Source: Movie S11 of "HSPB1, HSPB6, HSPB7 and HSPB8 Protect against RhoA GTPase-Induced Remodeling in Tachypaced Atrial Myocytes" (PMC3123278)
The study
The authors use HL-1 cells, a mouse atrial myocyte line, paced electrically at a fast rate (tachypacing) as a culture model of atrial fibrillation. They overexpress each of the ten human small heat shock proteins (HSPB1 to HSPB10) in turn and examine calcium transients, actin and RhoA signalling.

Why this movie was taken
It is one of a series with one movie per HSPB member, plus normally paced (1 Hz) and tachypaced (4 Hz) controls. Here the cells were transfected with HSPB9 and tachypaced at 4 Hz for 8 hours before imaging. They were loaded with the calcium dye Fluo-4-AM (green, brighter when calcium rises) and filmed live at 37°C on a spinning-disc (Nipkow) confocal with a 40x objective; the methods say recordings were made during 1 Hz stimulation. Single panel, 200 frames. The caption gives 2 ms between images, but no clock is printed, so the real duration is uncertain. No scale bar.

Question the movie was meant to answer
What do the calcium signals of HSPB9-overexpressing myocytes look like after 8 hours of tachypacing?

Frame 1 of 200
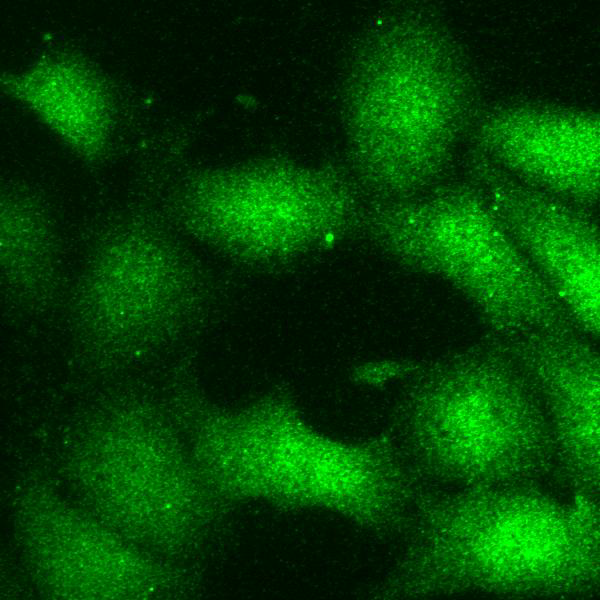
These are HL-1 atrial myocytes, growing here as a loose sheet in which some cells touch and others border empty gaps. In a healthy HL-1 culture, each action potential opens L-type calcium channels, and the small calcium entry triggers ryanodine receptors to release much more from the sarcoplasmic reticulum. Cytosolic calcium rises throughout the cell and activates the myofilaments, then falls as SERCA pumps it back into the store and the sodium-calcium exchanger expels the rest. Gap junctions can pass excitation between touching neighbours. Hours of tachypacing are known to weaken this cycle, as in atrial fibrillation, and the test is whether extra HSPB9, a small heat shock protein, preserves a strong transient.

At this moment Fluo-4 fills the cells diffusely, with no wavefront or local release site evident, so the cells are loaded and hold measurable calcium. Several cells glow more strongly than their neighbours, but Fluo-4 is a single-wavelength dye, so thickness and dye loading could explain this as well as calcium. One frame cannot tell rest from a transient's peak, nor show which cells carry HSPB9. The useful measure will be how far each cell brightens and dims against its own baseline, and whether cells do so together.

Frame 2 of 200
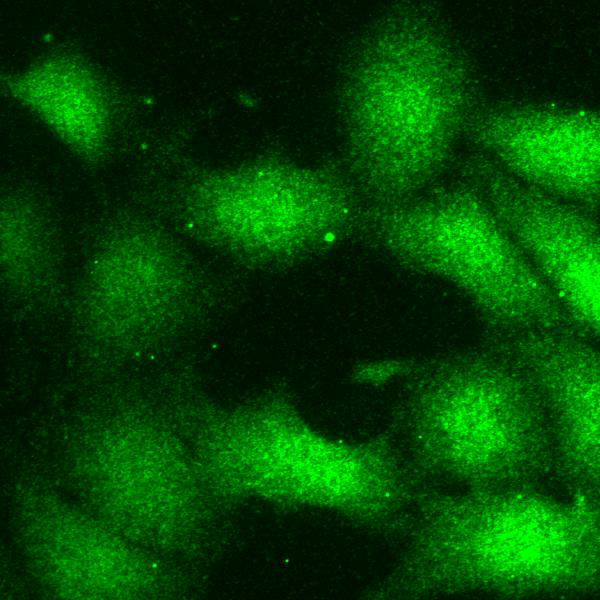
No cell starts or ends a calcium transient over this single step: every myocyte brightens by only about 4 to 8 percent, dim and bright cells alike, and cells that were bright or dim relative to their neighbours stay so. If the stated 2 ms interval is right, this is expected, because cardiac calcium typically takes tens of milliseconds to rise and hundreds to fall, so one step covers only a sliver of a beat. The near-steadiness therefore says nothing yet about whether HSPB9 protects calcium release.

A few pinpoint signals appear or vanish between the frames. They are probably not calcium sparks, the brief local openings of ryanodine receptor clusters, since some lie in cell-free gaps and others at cell edges, and they show no spreading halo. They also have no partner nearby in the other frame, so they cannot be followed as moving particles; single-frame detector events fit best, and they say nothing about the true interval.

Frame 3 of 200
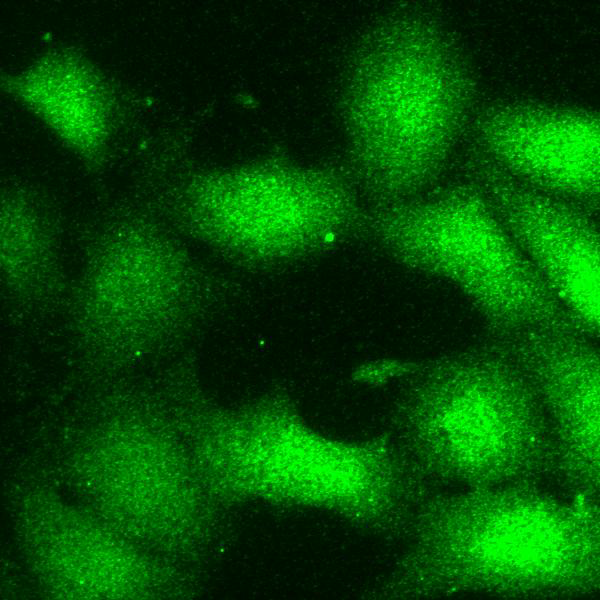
The myocytes all brighten together in this step, but this is probably not a calcium rise. Fluo-4 climbs by about 10 to 14 percent in nearly every cell, and the dim cells across the large gap gain about the same fraction as the bright cluster beside it; the brightest cells only gain more in absolute terms. A calcium transient should differ from cell to cell, because cells differ in store content, dye loading and pacing injury. An equal fractional gain everywhere fits a shared change in illumination better.

No wavefront crosses any cell, and there is no passage from one neighbour to the next. That would also suit a paced beat, in which ryanodine receptors throughout a cell open almost together, so the pattern alone does not exclude one. A true transient should keep rising over several frames and then fall slowly, whereas a lighting change should reverse quickly. It does not yet show whether HSPB9 preserves release.

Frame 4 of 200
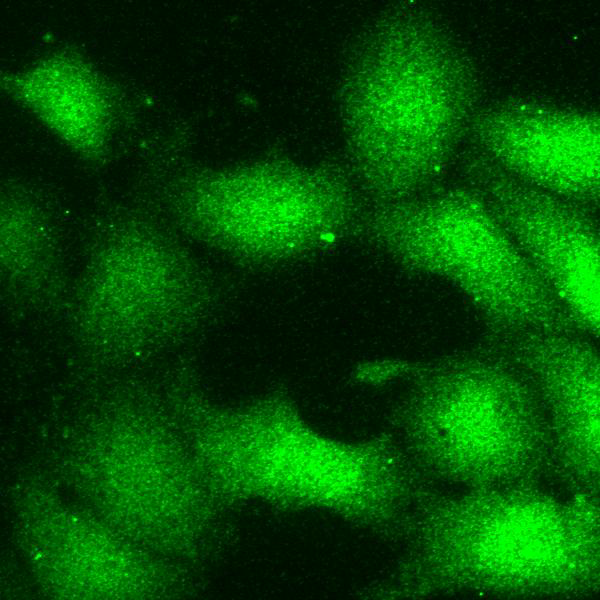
The myocytes hold their cytosolic calcium close to its previous level, and the shared brightening of the last frame does not continue. Fluo-4 stays diffuse and almost unchanged in the bright cells beside the large gap, and the dim cells across it do not brighten. This fits the earlier reading of a lighting change rather than a starting transient. Steady brightness means that calcium entry and release are roughly matched by removal over this step, but it cannot tell a resting cell from one on a plateau.

New pinpoint signals appear at cell margins and in cell-free areas, while a few persist in place. The persistent ones are probably dye-laden debris stuck to the dish or to cells; the new ones have no nearby predecessor and are more likely detector events than drifting particles or ryanodine receptor sparks. HSPB9's effect on release remains untested until the cells go through a recognisable beat.

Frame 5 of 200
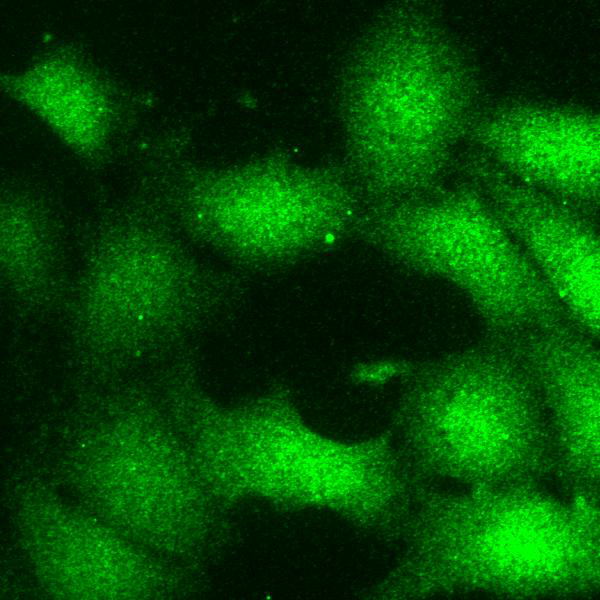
The myocytes are probably just starting a calcium transient, although the raw Fluo-4 signal dips. The rhythmic change in illumination, which scales every cell alike, should dim them by about 11 percent in this step, but most lose only about 3 to 9 percent, and the rounded cell beside the gap loses least. Allowing for the lighting, the cells as a whole have therefore gained about 7 percent, the rounded cell more. That fits the first opening of ryanodine receptors throughout each cell, with no wavefront and no site from which calcium spreads.

One step is too little to prove a beat; a real one should keep climbing for several frames even as the lighting swings back.

Most pinpoint signals have again changed place, while the one at the lower edge of the cell above the gap persists. Because it stays bright where it is without spreading into the cytoplasm, it is probably a dye-filled particle or vesicle stuck to the cell rather than a spark. HSPB9's effect cannot yet be judged.

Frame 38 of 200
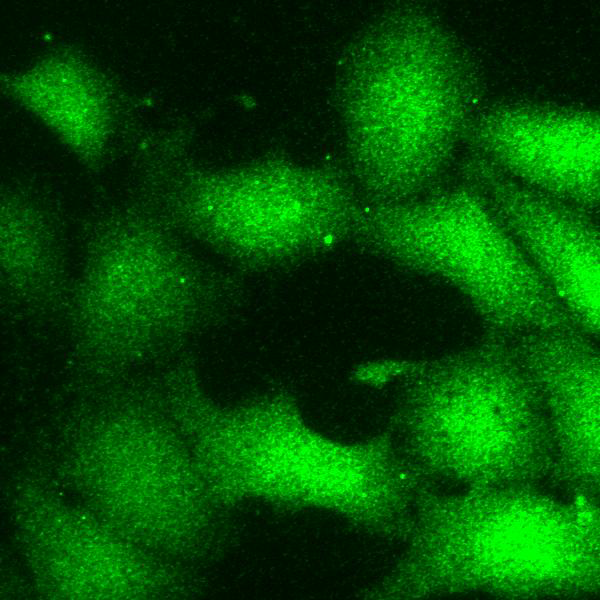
The myocytes run a shallow but genuine paced calcium cycle, and a second beat is at its peak now. In the first beat, Fluo-4 climbed from frame 5 to a peak near frame 9, then fell slowly until frame 34; at frame 35 all cells rose again. The swing averages about 20 percent over the cell layer. Ryanodine receptors probably open throughout each cell almost together, since the cells reach half their rise within about one frame of each other, and SERCA and the sodium-calcium exchanger then clear calcium over most of the beat.

A faster ripple, about every four frames, rides on top. It has the same fraction in bright cells, dim cells and stationary debris, so it is lighting, not beats, and it explains why the cells look dimmer now than two frames ago.

A 30-frame beat at 2 ms would last only 60 ms. If it follows 1 Hz pacing, each frame is about 33 ms, so the rise takes about 150 ms.

The thin process that the rounded cell extends into the gap swings far more, by about half, perhaps because little static dye lies above and below it. Without controls, any HSPB9 protection remains unproven.

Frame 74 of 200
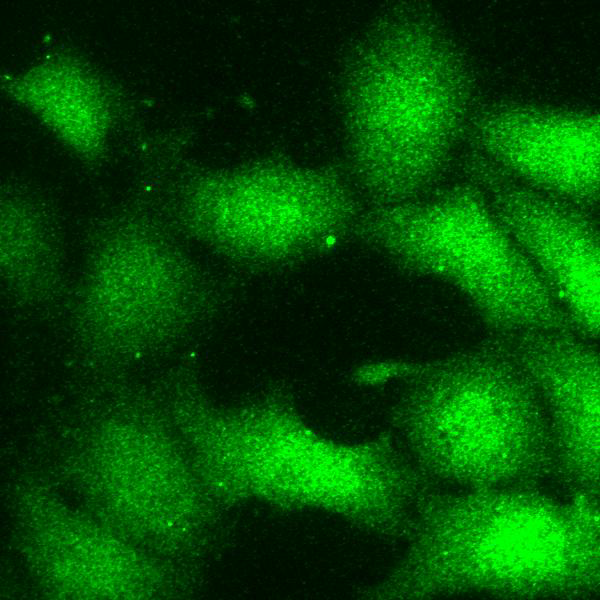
The myocytes complete one calcium beat and begin the next, with no clear gain or loss of strength since frame 38. Fluo-4 drains slowly from the second beat until about frame 64, then climbs again in all cells over frames 65 to 69, and by now about a quarter of that rise has been lost. The beat thus keeps its 30-frame spacing, as expected if the stimulator rather than a wandering pacemaker cell sets the rhythm.

Touching and more isolated cells rise together, with no visible wave between them, so a common pacing stimulus explains this better than slow cell-to-cell spread. The four-frame lighting ripple makes the present frame look like a low point, but the cells are still near the top of the beat.

The decline is gradual and is still under way when the next beat begins, so SERCA and the sodium-calcium exchanger probably need nearly the whole beat to clear what was released. The level before each beat stays the same, so there is no progressive overload. The swing remains about 20 percent, as expected if tachypacing has weakened release and HSPB9 has not restored it, but that needs the control movies.

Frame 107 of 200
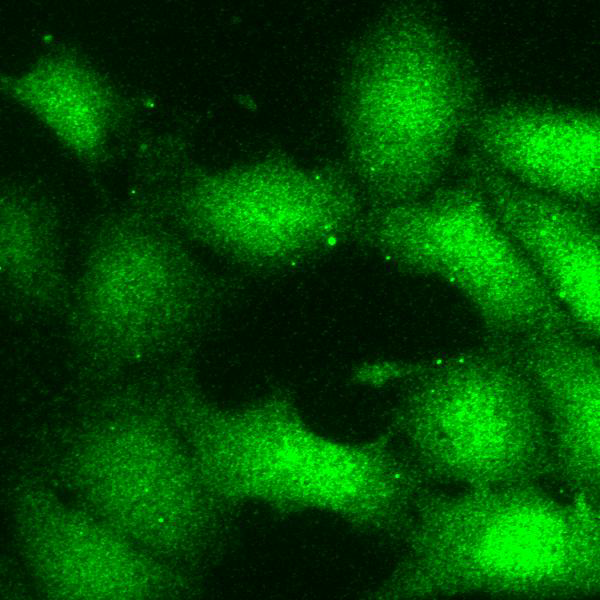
The myocytes repeat the same calcium beat on schedule, with no clear change in resting level or strength since frame 74. Fluo-4 finishes its slow decline near frame 94, rises in all cells from frame 95 to about frame 98, and is now about halfway back down. A rise of three or four frames followed by a decline lasting most of the beat fits ryanodine receptor release and slower clearance through SERCA and the sodium-calcium exchanger. At 33 ms per frame, half the rise is lost only after about 0.35 to 0.4 s, a slow recovery.

The quicker swings of the last few frames are the lighting ripple, which every cell shares in equal proportion, so the cells have not returned to rest.

In the rounded cell, a few small dark spots, probably dye-excluding vesicles, stay in the same places with steady contrast at the beat's peak and trough. They give no sign of movement through focus, and the cell borders do not shift with the beat, so any shortening is too small to see.

Excitation still reaches the cells together. The limited swing gives no sign of robust release, but HSPB9's effect still needs the control movies.

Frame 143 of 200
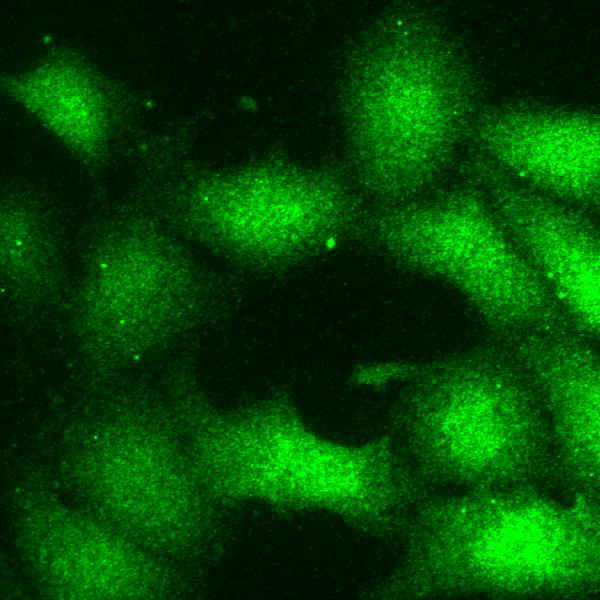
The myocytes run a further calcium beat of the same size, with no change in strength and no sustained overload since frame 107. Fluo-4 drains to its resting level by about frame 124, rises together in all cells from frame 125 to about frame 128, and has since lost about two thirds of that rise. The beat remains strongly asymmetric: a rise of about four frames and a decline that fills the rest of the 30-frame cycle, as expected for quick ryanodine receptor release and slow removal by SERCA and the sodium-calcium exchanger. Each beat matches the last, so the cells do not alternate between strong and weak release, a common sign of failing calcium handling.

The near-symmetric four-frame swing over the latest frames is the lighting ripple, not a beat.

Cells differ in how much they respond: the rounded cell swings by roughly a fifth, while the small triangular cell away from the gap barely changes, perhaps because its store or excitation is weaker. The dark spots in the rounded cell stay where they were, and cell outlines do not move with the beat, so contraction is not evident. Release looks stable but modest, which gives no clear sign that HSPB9 restores a strong transient.

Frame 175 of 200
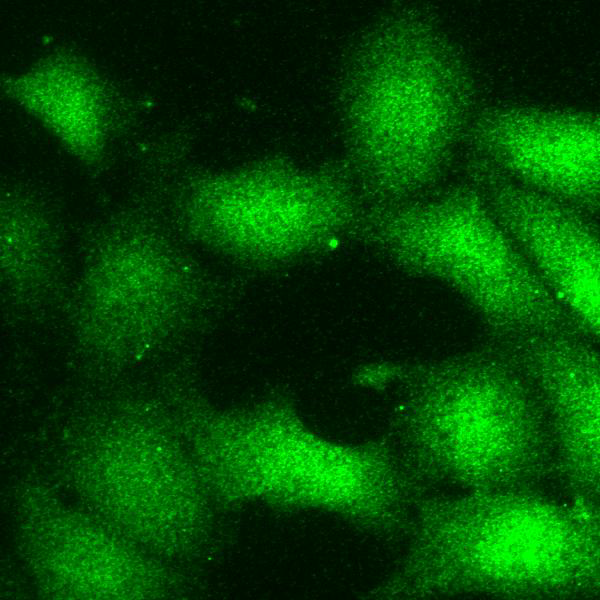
The myocytes keep their calcium beat steady: since frame 143 neither the resting Fluo-4 level nor the size of the swing has clearly changed, so late in the movie there is still no rundown of release and no overload. The previous beat ends near frame 154; cells on all sides of the gap then rise together from frame 155 to about frame 158 or 159, and by now about three quarters of the rise has been cleared.

This again fits brief ryanodine receptor release followed by slow removal through SERCA and the sodium-calcium exchanger. The quicker swing in the last few frames belongs to the lighting ripple.

The rise is largest, in proportion, in the thin process of the rounded cell and along the thinner rims of the larger cells, and smallest over their thick, bright centres. Dye above and below the focal plane, and clipping of the brightest signal, probably mask part of the change there, so release may be somewhat stronger than the cell average suggests.

Cells keep their borders through the peak, so any shortening is too small to see. Excitation probably still captures the whole sheet, but the swing stays modest, and whether HSPB9 protects release depends on the paced controls.

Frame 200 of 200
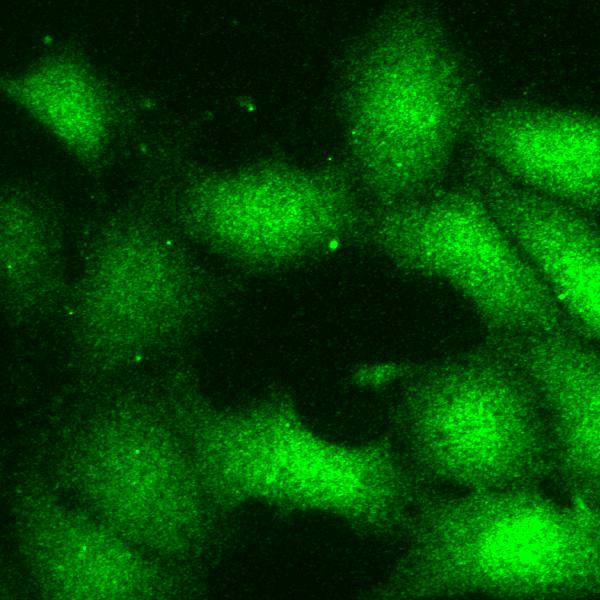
The myocytes end the movie partway through a seventh calcium beat, with resting level and swing close to those of the earlier ones. Fluo-4 reaches its low point near frame 184, rises in cells all around the gap from frame 185 to about frame 189, and has lost about two thirds of that rise by the last frame. Seven beats of equal spacing and nearly equal size, with a quick rise and slow fall, make a strong case for synchronized ryanodine receptor release followed by clearance through SERCA and the sodium-calcium exchanger. Lighting cannot explain them: its ripple is far faster and equal everywhere, whereas the beat ranges from about 5 percent in the small triangular cell to about 50 percent in the rounded cell's thin process.

The rounded cell's dark spots remain in place with steady contrast, and no outline moves with the beat, so contraction is not seen.

After 8 hours of tachypacing, HSPB9-transfected cultures thus keep a regular but modest transient. That gives no clear sign of protection, which needs the paced controls.

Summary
HL-1 atrial myocytes normally turn each paced action potential into a calcium transient: L-type channels admit a little calcium, ryanodine receptors release much more, and SERCA and the sodium-calcium exchanger remove it. Here the cells go through seven such beats, starting near frames 5, 35, 65, 95, 125, 155 and 185. In each, Fluo-4 rises over about four frames in all cells together, without a visible wave, then falls slowly until the next beat. The swing averages about 20 percent and neither it nor the resting level changes clearly, so there is no rundown, overload or alternation of strong and weak beats.

A faster ripple, about every four frames, rides on this. It scales unclipped cells and stationary debris alike and recurs in the control movies, so it comes from the lighting or scanner and must not be read as beats.

Beats 30 frames apart cannot fit 2 ms steps, which would mean about 17 per second. If they follow the 1 Hz stimulus, each frame is about 33 ms and the movie lasts about 6.7 s. The rise then takes about 150 ms and half the signal is cleared about 0.35 to 0.4 s after the peak.

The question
After 8 hours of tachypacing, HSPB9-transfected myocytes follow every stimulus with small, slow calcium transients. Compare frames 34 and 40, 62 and 68, or 123 and 129. Measured the same way, the normally paced control swings by about 180 percent, peaks in about two frames and loses half in about six. The tachypaced control swings by about 33 percent, with a slow rise and a half-decay of about twelve frames, close to this movie. The HSPB6 and HSPB8 movies reach about 65 percent and HSPB10 about 40. HSPB9 thus shows no rescue of release or of recovery speed here. This agrees with known loss of calcium transients in tachypaced HL-1 cells (PMC6428932) and with reports that HSPB1, HSPB6, HSPB7 and HSPB8 raise them; HSPB9 is normally found in testis and not in heart (PMC5465041).

The movie answers the question well for this field. The comparison uses one movie per condition, with different brightness, some clipping and no transfection marker, so it cannot give an average effect of HSPB9.

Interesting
First, the response is uneven. The rounded cell's thin process swings by about half with each beat, many cell rims by about a third, thick centres by about 10 to 20 percent, and the small triangular cell by only 5. Dye out of focus and clipped signal in the centres may hide much of the change, but weaker release in some cells is also possible. Confidence in the difference is high, in its cause low. Optical sectioning with a ratiometric dye and tagged HSPB9 would test it.

Second, a bright body at the edge of the cell above the gap keeps its brightness throughout and shifts slightly toward the gap, partly with a slow drift of the whole field. An apparent fade around frames 40 to 60 along a fixed line reflects a small sideways shift. It is probably a dye-filled vesicle or attached debris; its persistence argues against a calcium spark. Confidence is moderate. Membrane and lysosome markers would identify it.

Third, the rounded cell holds several small dark spots that stay in place with steady contrast through every beat. They may be dye-excluding vacuoles or lipid droplets, possibly linked to tachypacing stress. Their stillness, with outlines that do not move with the beat, means no contraction is visible, as expected if weak transients barely activate the myofilaments. Confidence in the stillness is high, in the identity low. Lipid and lysosome dyes in paced and unpaced cells would separate these.

